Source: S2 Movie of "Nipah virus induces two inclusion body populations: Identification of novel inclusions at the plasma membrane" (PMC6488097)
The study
The authors examine inclusion bodies, cytoplasmic accumulations of viral nucleocapsid proteins, in cells infected with Nipah virus or transfected with plasmids for its proteins. They ask where these bodies form, what they contain, and whether the viral matrix (M) protein affects them.

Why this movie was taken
It is the no-M comparison for a companion movie in which M was also expressed. Live Vero76 cells were transfected with only the Nipah nucleoprotein (N, untagged) and the phosphoprotein fused to eGFP (P-eGFP); no virus is present. Green is P-eGFP, used to detect inclusion bodies. Nuclei and plasma membrane carry no marker. Single panel, Nikon TE2000 microscope, 63x oil objective. The methods give imaging from 14 h after transfection, one picture every 50 s; the printed clock (h:min:s) starts at zero and reads about 1 h 29 min in the last usable frame. Scale bar 10 µm.

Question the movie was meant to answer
When N and P are expressed without M, where in the cell does the P-eGFP signal collect, if anywhere, and how does it behave over time?

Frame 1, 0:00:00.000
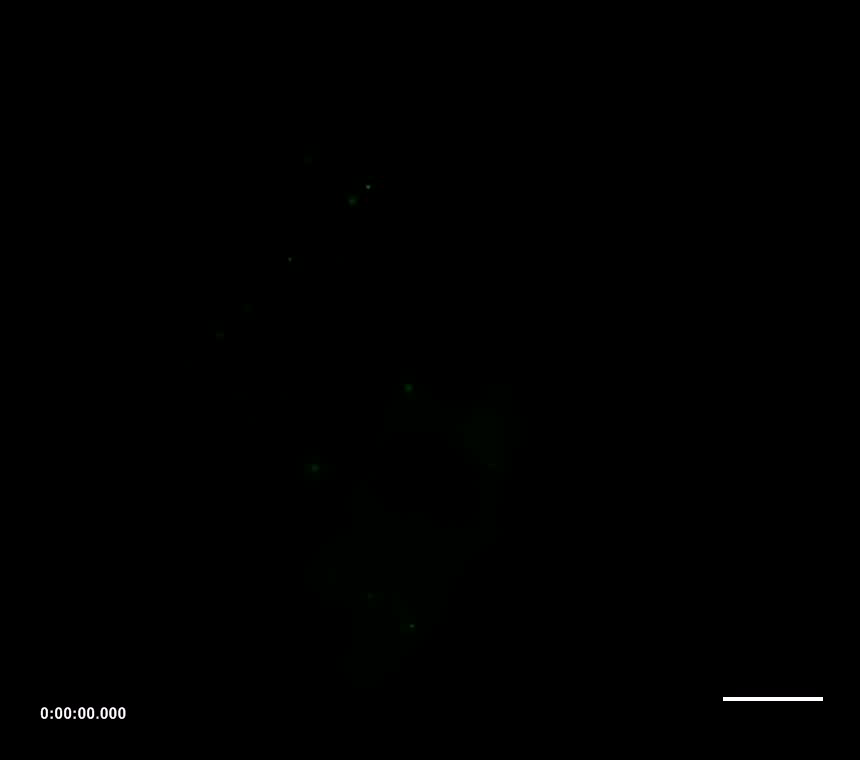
Two Nipah virus proteins are at work here without the rest of the virus. In infection, N coats the viral RNA to form the nucleocapsid. P, a tetramer, keeps newly made N soluble and tethers the polymerase to the nucleocapsid. Each P can contact several N molecules, so the pair can build a multivalent network. In related viruses, N and P alone are enough to form inclusion bodies, and in measles and rabies viruses these behave like liquid condensates. M normally links nucleocapsids to the plasma membrane for budding. Leaving it out tests where N and P gather, and how their assemblies grow and move, without that link.

At the start of imaging, about 14 h after transfection, this cell appears to have made little P-eGFP. Most of it is spread thinly through the cytoplasm around a darker area that is probably the nucleus, consistent with P staying cytoplasmic. A few faint puncta, about a micrometre across or less, already stand out and are probably early N–P assemblies. They are scattered, with no obvious gathering at one site. Several lie beyond the visible haze, so they could belong to dimmer parts of this cell, to a neighbour, or to debris. With no membrane marker, their distance from the cell edge cannot be judged.

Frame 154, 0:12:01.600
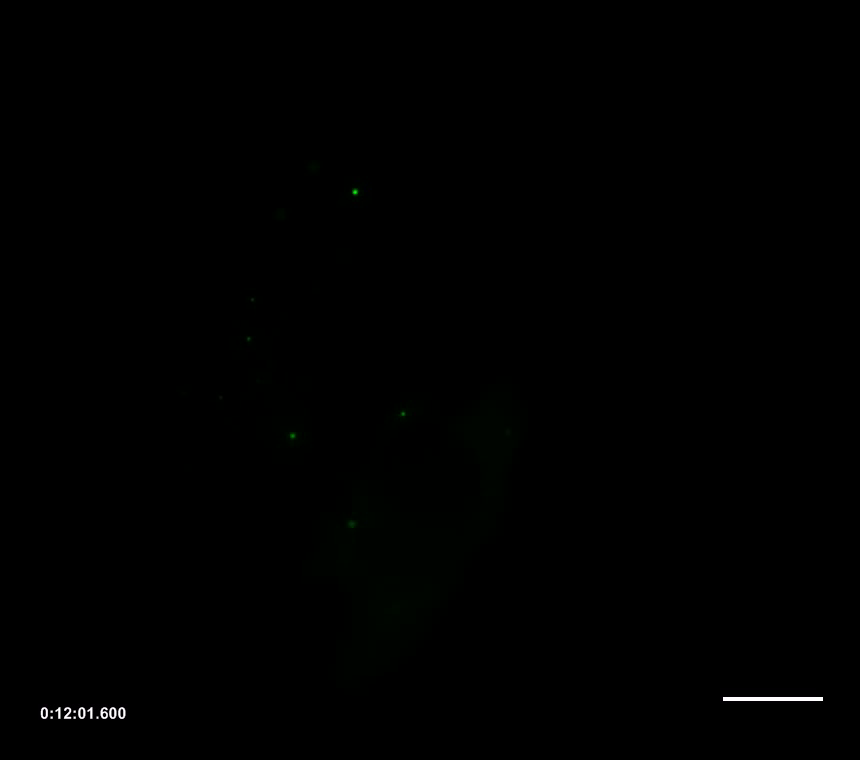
The N–P assemblies stay few and separate, but they move widely and one pair probably fuses. The outermost two close from about 2 µm apart to about 1 µm by 2:16, and by 3:45 a single, brighter punctum occupies the site, persisting to 12 min. Its total P-eGFP signal nearly equals the two partners' sum, which fits coalescence, as expected if these bodies are liquid-like, and argues against one partner simply leaving the focal plane. The contact itself falls between pictures.

The punctum beside the probable nucleus makes a round trip. Between 1.5 and 4 min it runs about 4 µm along the nuclear margin and comes within 1 µm of a fainter punctum, then returns by 5:15 without an obvious merger. Steps of up to about 3 µm suggest a brief motor-driven run or local flow, though identity is inferred between pictures. A lower punctum ends about 6 µm nearer the nucleus, while others drift a few micrometres. They share no destination. Without M, nothing yet draws them together. Diffuse P-eGFP still fills the cytoplasm and spares the nuclear area.

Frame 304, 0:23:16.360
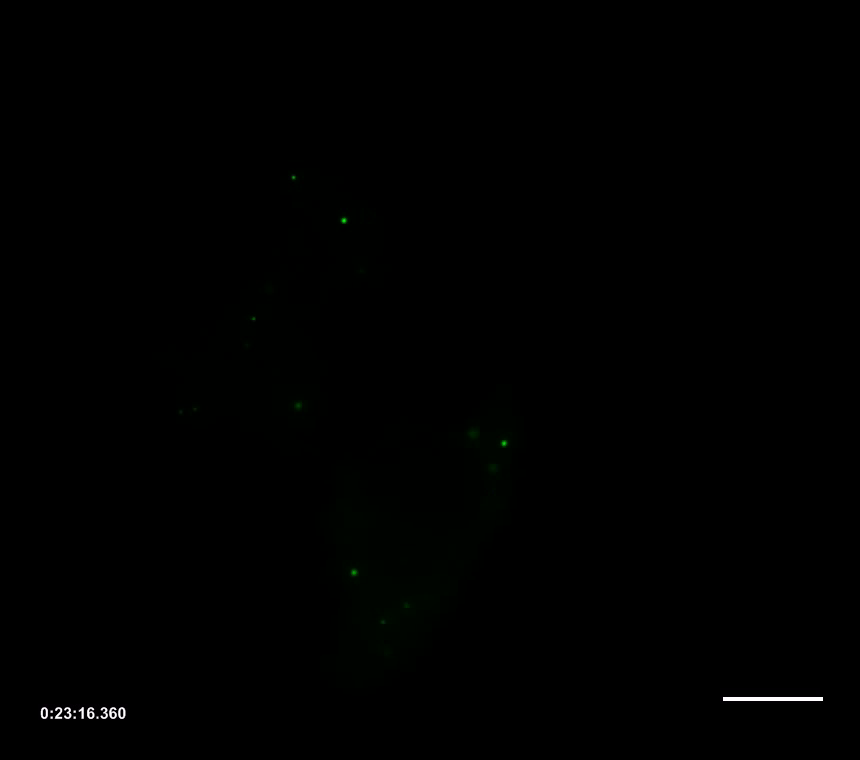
The cell now holds more visible N–P assemblies, still small and scattered, and some move in bursts. Between about 13.5 and 16 min, the punctum at the nuclear margin apparently travels 6–7 µm around the probable nucleus to its opposite flank, outpacing most others. If it is the same body, a short motor-driven run or cytoplasmic flow is more likely than diffusion alone. There it comes close to other puncta, yet three separate bodies are visible by 23 min, so proximity does not guarantee fusion; they may lie at different depths.

In the lower cytoplasm, additional puncta appear from about 17 min, either newly assembled from the diffuse P-eGFP pool or brought into focus. The larger body there moves roughly 5 µm away from the nucleus, countering any inward trend. The outermost body stays single, even after briefly blurring, which favours the earlier coalescence. Very faint haze around the outer group suggests a dimly expressing neighbour rather than debris.

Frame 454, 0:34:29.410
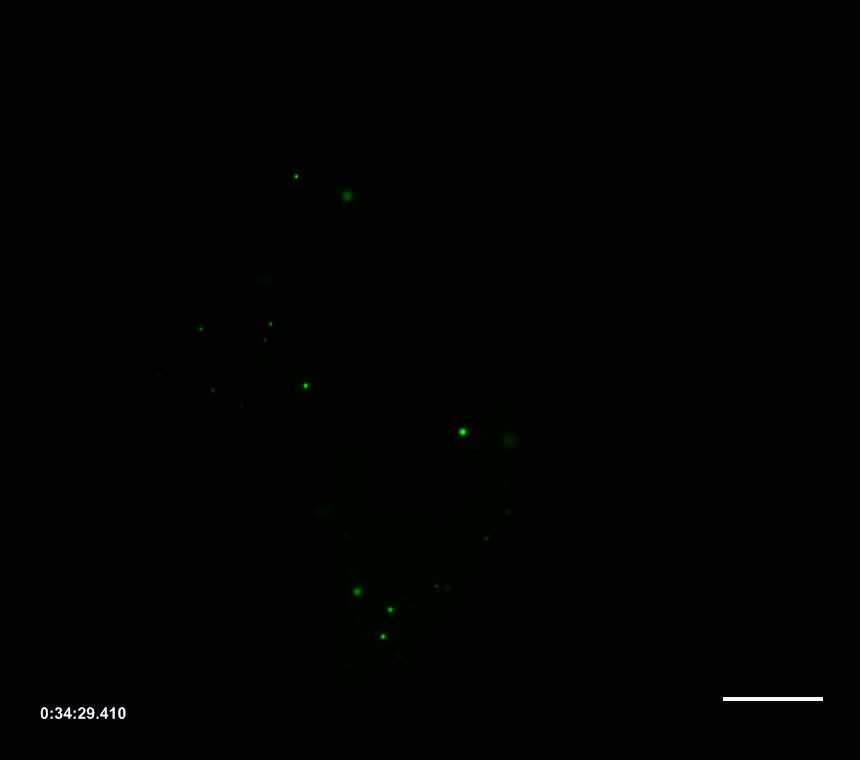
N–P assemblies on the nuclear flank probably coalesce, giving a second sign of liquid-like behaviour. The three bodies there stay separate until about 28.5 min. Two are less than 2 µm apart by 30–31 min, and by 31.5 min a single, brighter, compact body takes their place, with the third still beside it. The bright body remains at 34 min while the third blurs out of focus. Its total P signal is about twice that of the brighter partner alone and close to the pair's sum, so loss of one partner from focus is an unlikely explanation, although contact itself is not resolved. This tempers my earlier point that these neighbours stay separate: they may need time to meet at the same depth.

Elsewhere, bodies jostle without merging: the three in the lower cytoplasm rearrange but stay some 2–3 µm or more apart. Additional faint puncta appear around the nucleus and in the dim neighbour, probably a mix of new assembly from diffuse P and refocusing. Without M, growth by local encounter continues, and the bodies show no common destination.

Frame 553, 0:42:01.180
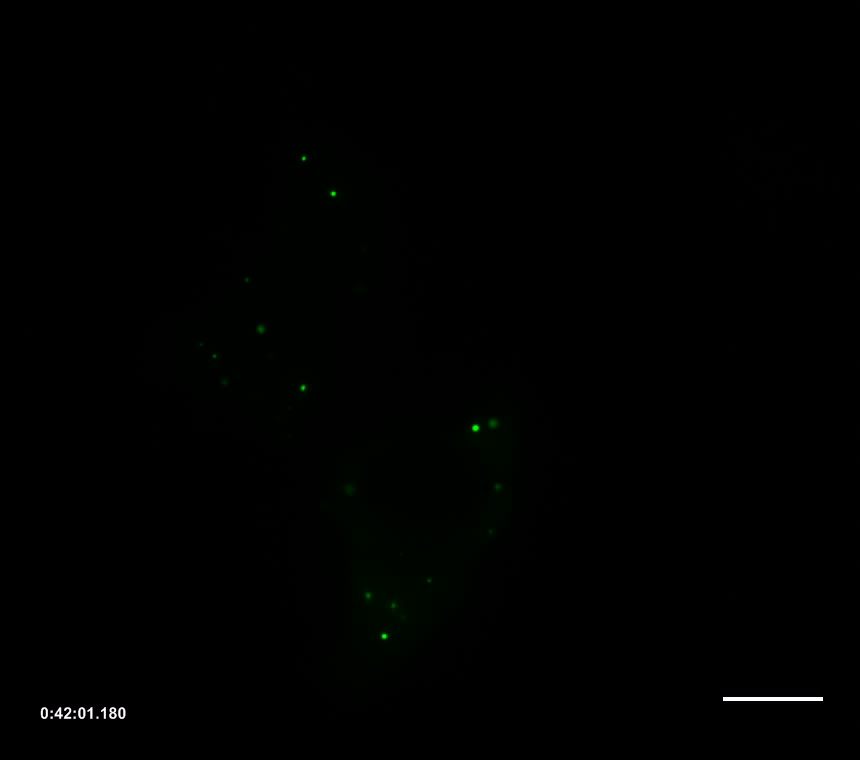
N–P bodies probably merge once more while other close encounters fail, so proximity alone does not ensure coalescence. In the dim neighbour, two small puncta about 1.7 µm apart at 34 min nearly touch by 37 min. By 39 min a single, larger-looking body occupies the site and persists to 42 min, though it is slightly out of focus, which may exaggerate its size. By contrast, the two outermost bodies close from about 5 µm to 2 µm within a minute around 38.5 min, then separate again to about 4.5 µm. On the nuclear flank, the bright body and its neighbour approach from nearly 5 µm to just under 2 µm by 40.5 min and then stall; their different focus suggests that depth separates them.

The lowest body strays some 3–4 µm and returns almost to its start. Such reversals fit wandering within crowded, stirred cytoplasm better than sustained transport. Without M, bodies remain dispersed on several sides of the probable nucleus, with no shared destination.

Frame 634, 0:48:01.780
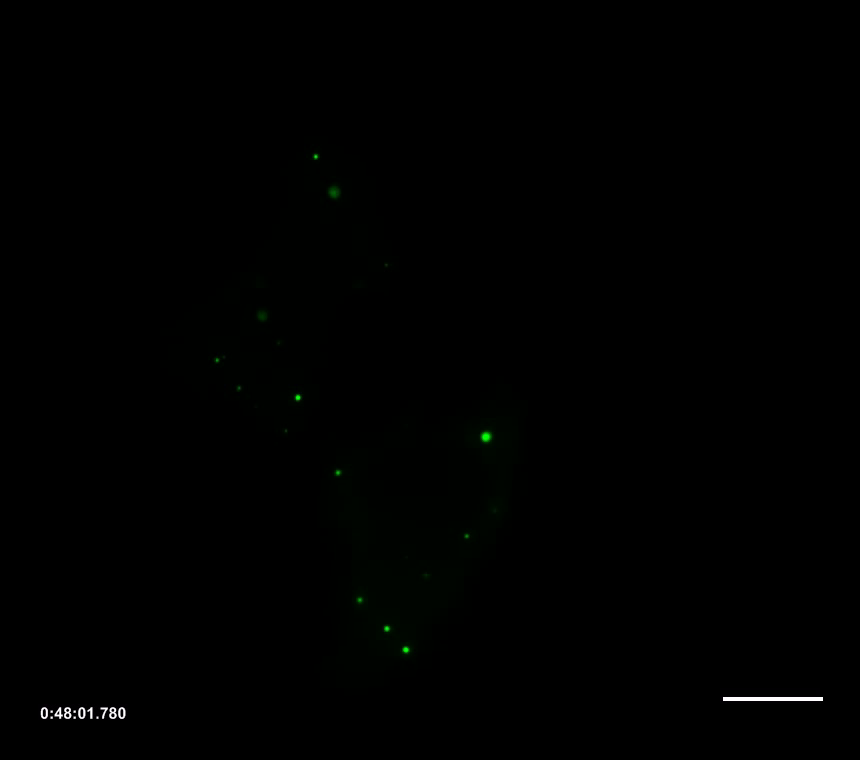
N–P bodies coalesce again, giving the clearest liquid-like behaviour so far. On the nuclear flank, the stalled pair closes from about 1.8 to 1.1 µm by 42.8 min. By 43.5 min a single larger, brighter, round body replaces them and stays that way through 48 min. Its total P signal is at least the sum of the two partners and nearly twice the brighter one, so neither was simply lost from focus; any depth gap I inferred earlier was only temporary.

In the lower cytoplasm, a small body lies within about 1 µm of one neighbour without joining it, then probably the same body turns up about 1.2 µm from the lowest one. It swings out to nearly 3 µm and returns by 45 min. At 45.8 min the pair appears as one slightly elongated body, and by 46.5 min as a rounder one. That round body is no brighter than the larger partner alone, so the small one may have left focus rather than fused.

The outermost pair and most other bodies remain separate. Without M, local encounters yield a larger body on the flank, but bodies stay scattered around the probable nucleus.

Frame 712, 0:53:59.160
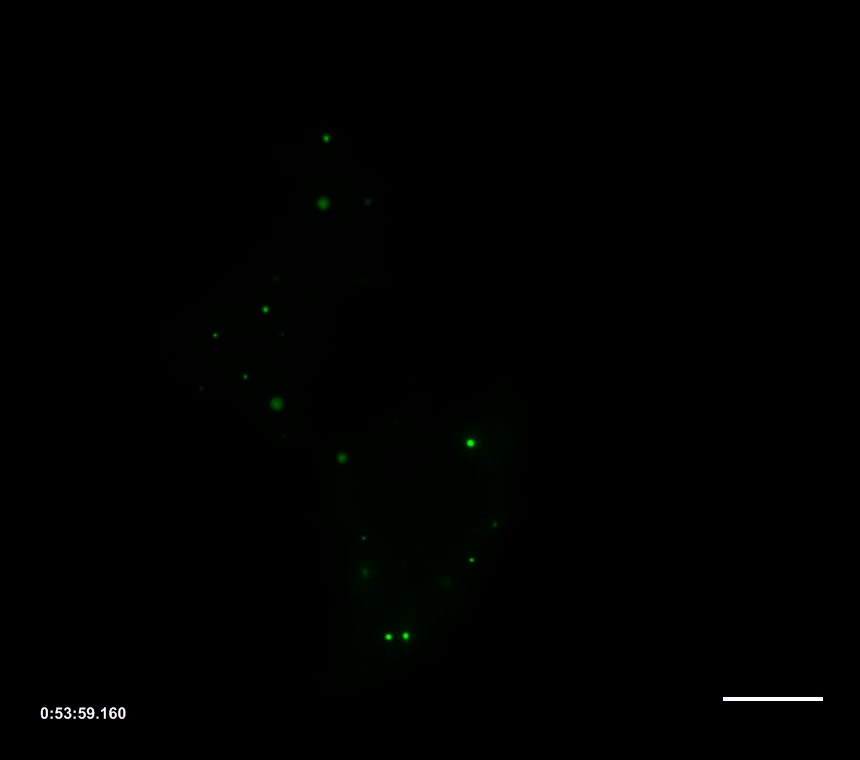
The N–P bodies rearrange without any clear coalescence, so growth by merging is intermittent and limited by productive encounters. The lowest two, still about 3 µm apart near 51 min, close steadily to just under 2 µm by 54 min. Both remain sharp, so they probably lie at similar depth, but they have not joined. The outermost pair does the opposite, separating from about 4 to 6.5 µm.

The body formed on the nuclear flank stays single throughout, strengthening the case for coalescence there. In the dim neighbour, one body spreads into a faint disc while another sharpens to a point. These opposite changes fit bodies moving through the focal depth rather than growing or shrinking.

Directions remain mixed: one lower body moves roughly 3 µm toward the nucleus, while another on the opposite side moves slightly away. A small punctum also appears beside the probable nucleus, newly assembled or newly in focus. Without M, wandering still produces no shared destination.

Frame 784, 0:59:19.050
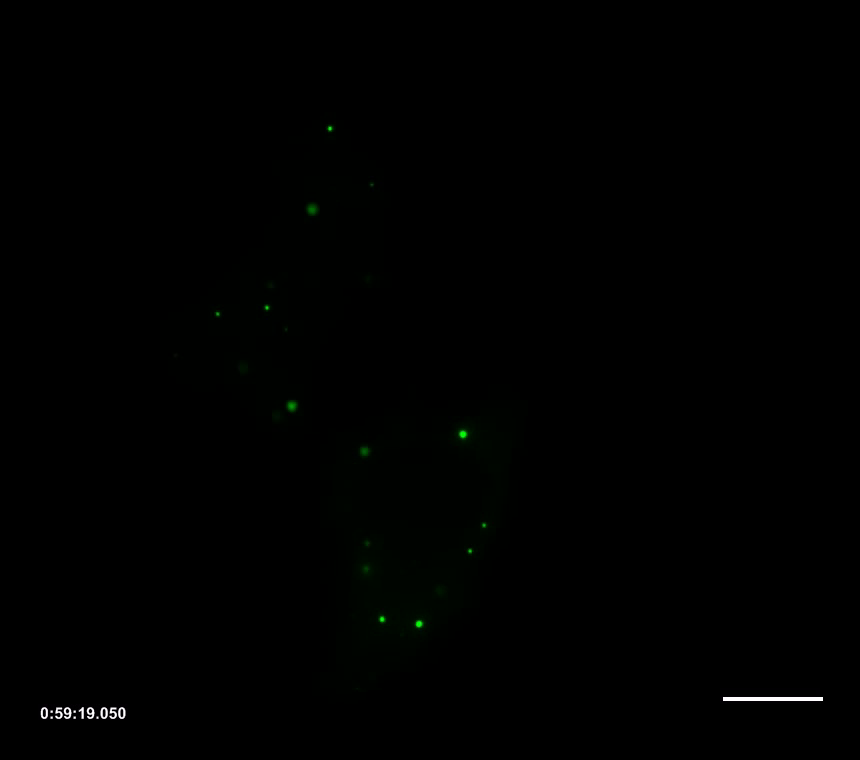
Near-encounters between N–P bodies come apart again, so meeting is not enough for fusion and no new coalescence is clear. The lowest pair, which I described as steadily closing, jumps from about 1.7 to 3 µm apart within 45 s and then stays roughly 3–4 µm apart. Along the nuclear side of the lower cytoplasm, two small bodies close from about 4 to 1.5 µm by 58.5 min, only to reopen to 3 µm. Such partners probably get carried apart by stirring before they touch, or lie at different depths.

In the dim neighbour, the body that borders this cell briefly looks notched at 58.5 min, and a faint body lies beside it by 59 min. This could be contact or mere overlap, but a merger is not shown.

The body formed on the nuclear flank remains single and compact, again consistent with stable fusion. Another body moves about 2 µm toward the probable nucleus, while the outermost pair spreads further, so movement still lacks a common destination.

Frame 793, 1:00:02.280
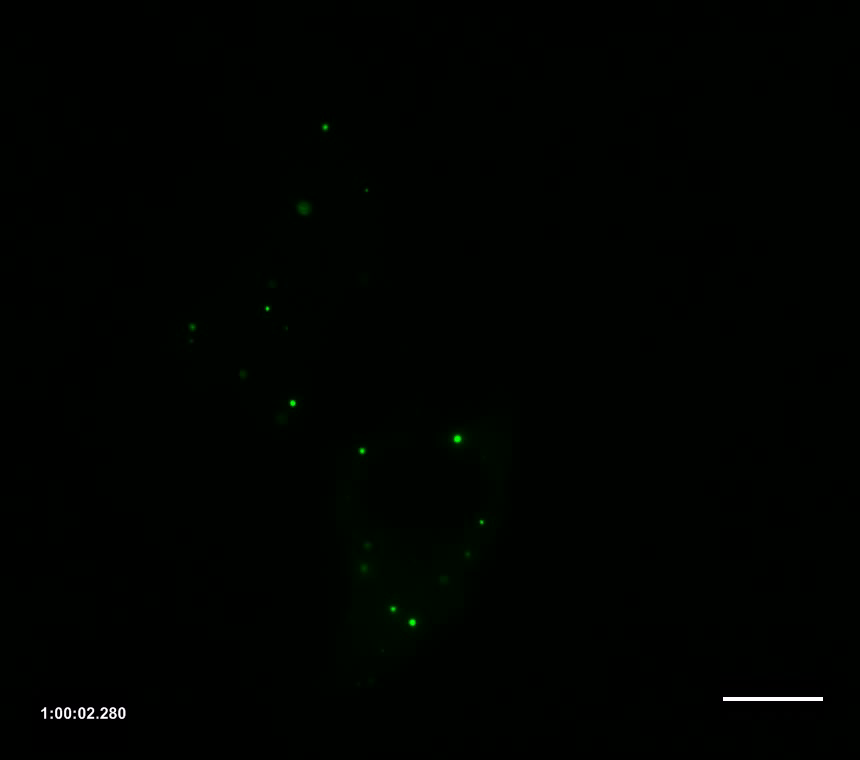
N–P bodies in the dim neighbour still make short, fast excursions alongside slow drift, and nothing clearly fuses. Within about 43 s, one body probably moves nearly 3 µm toward that cell's outer side, while most others shift by 1 µm or less. It ends about 1.4 µm from a faint punctum, probably the one that lay farther out before. A step this uneven suggests local cytoplasmic stirring or a brief motor-driven run, although identity is inferred between frames.

The lowest pair closes again, from about 3.6 to 2.3 µm, so its separation is reversible in both directions.

The body bordering this cell sharpens to a compact point while its faint companion stays blurred, about 2 µm away. They are separate bodies at different depths, so the earlier notch was more likely overlap than fusion. The sharpening also shows that defocus had inflated this body's apparent size. Without M, the bodies remain dispersed.

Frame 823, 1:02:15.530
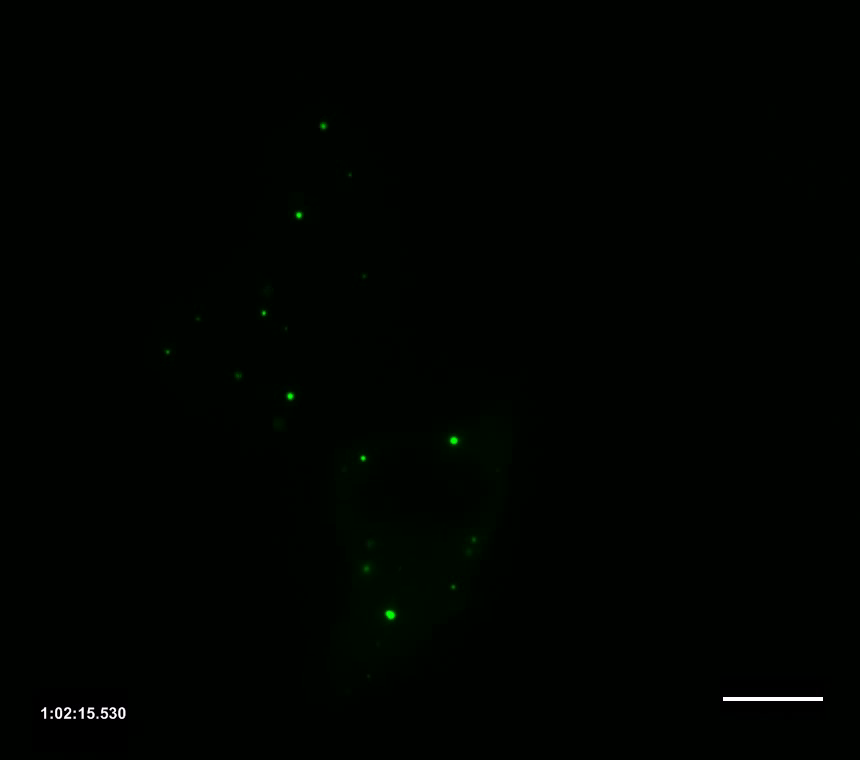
The lowest pair of N–P bodies comes close enough to touch or overlap, but fusion is not shown. The two close from about 2.3 to 1 µm within 45 s. By 1:01:31 they form one bright, lobed shape with centres about 0.5 µm apart, and at 1:02:15 the shape is more compact yet still elongated, best described as two overlapping bodies. Liquid droplets that had joined should relax toward one sphere; viscous droplets would do so slowly, while adhering bodies, or bodies stacked at slightly different depths, could keep this outline. The pictures do not separate these possibilities, but the approach shows that earlier separations were not a fixed barrier.

In the dim neighbour, the close pair toward the outer side ends about 4.5 µm apart, so that contact was again unproductive. A blurred disc there sharpens to a compact point, as expected from a change in focal depth. Near the nuclear margin, two small bodies approach to about 1.3 µm, still separate. Without M, encounters remain local and the bodies stay dispersed.

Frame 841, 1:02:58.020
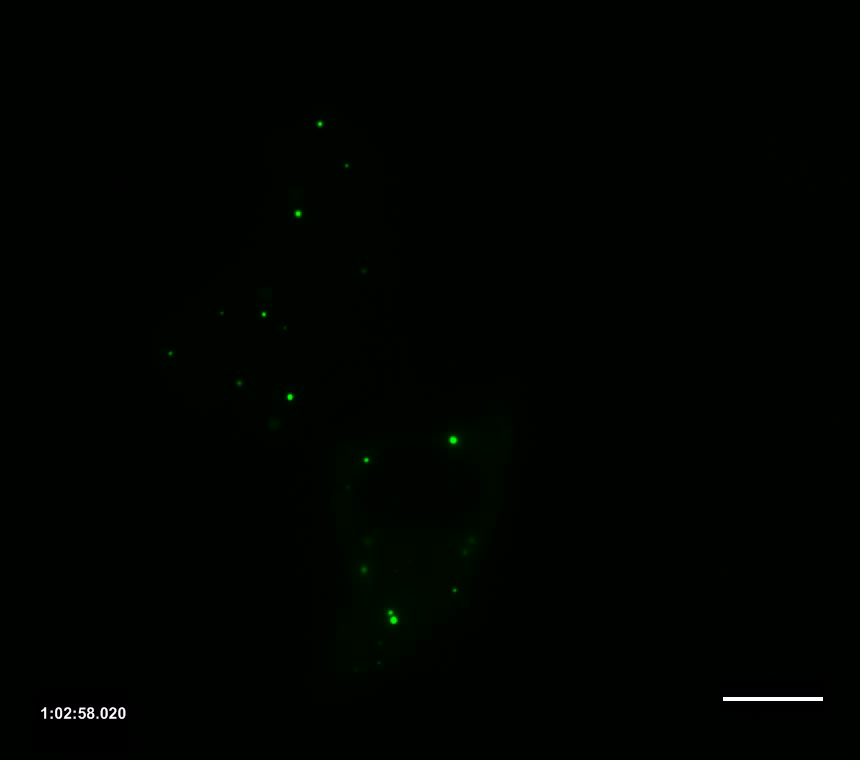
The lowest pair of N–P bodies has not fused. The lobed shape now resolves into a large round body and a smaller one, with centres about 0.8 µm apart. Each carries roughly the P signal it had before they overlapped, and no other nearby punctum is missing that could have supplied the smaller body. These are therefore probably the same partners, which overlapped or touched without mixing. Fission of a merged body is possible but would need to restore both sizes by chance. Short-lived compact shapes near the resolution limit are thus weak evidence for fusion. The nuclear-flank body, single for some 19 min and carrying its partners' combined signal, remains the strongest case.

In the dim neighbour, one faint body probably moves about 2.5 µm inward, while most others shift 1 µm or less, another uneven step that suggests local stirring or a brief motor-driven run. The small pair near the nuclear margin holds about 1.3 µm apart as both blur. Without M, the bodies stay dispersed.

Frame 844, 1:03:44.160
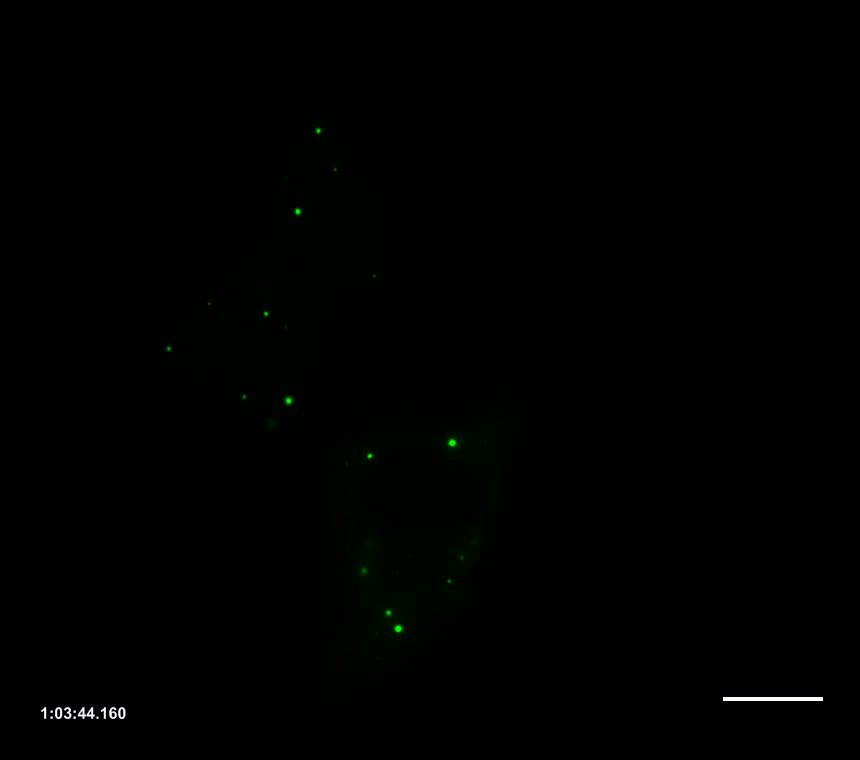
The lowest N–P pair parts cleanly, which supports the view that the two bodies had overlapped or briefly touched without fusing. Their centres go from about 0.8 to 1.9 µm apart, with no visible bridge. Touching liquid droplets of the same composition would be expected to merge, so these probably passed at slightly different depths, although more gel-like surfaces or fission of a merged body remain possible. The larger partner makes nearly all of the movement, about 1 µm, while the smaller stays almost still. Free diffusion would favour the smaller one, so local stirring or tethering may contribute, though a single step is weak evidence.

The small pair near the nuclear margin also opens, from about 1.3 to 2 µm. In the dim neighbour, bodies shift up to about 1.6 µm in different directions. The faintest puncta at this cell's lower end become harder to see just as the whole picture darkens, so their loss does not show disassembly; two are still detectable. The nuclear-flank body stays single. Without M, the bodies remain scattered.

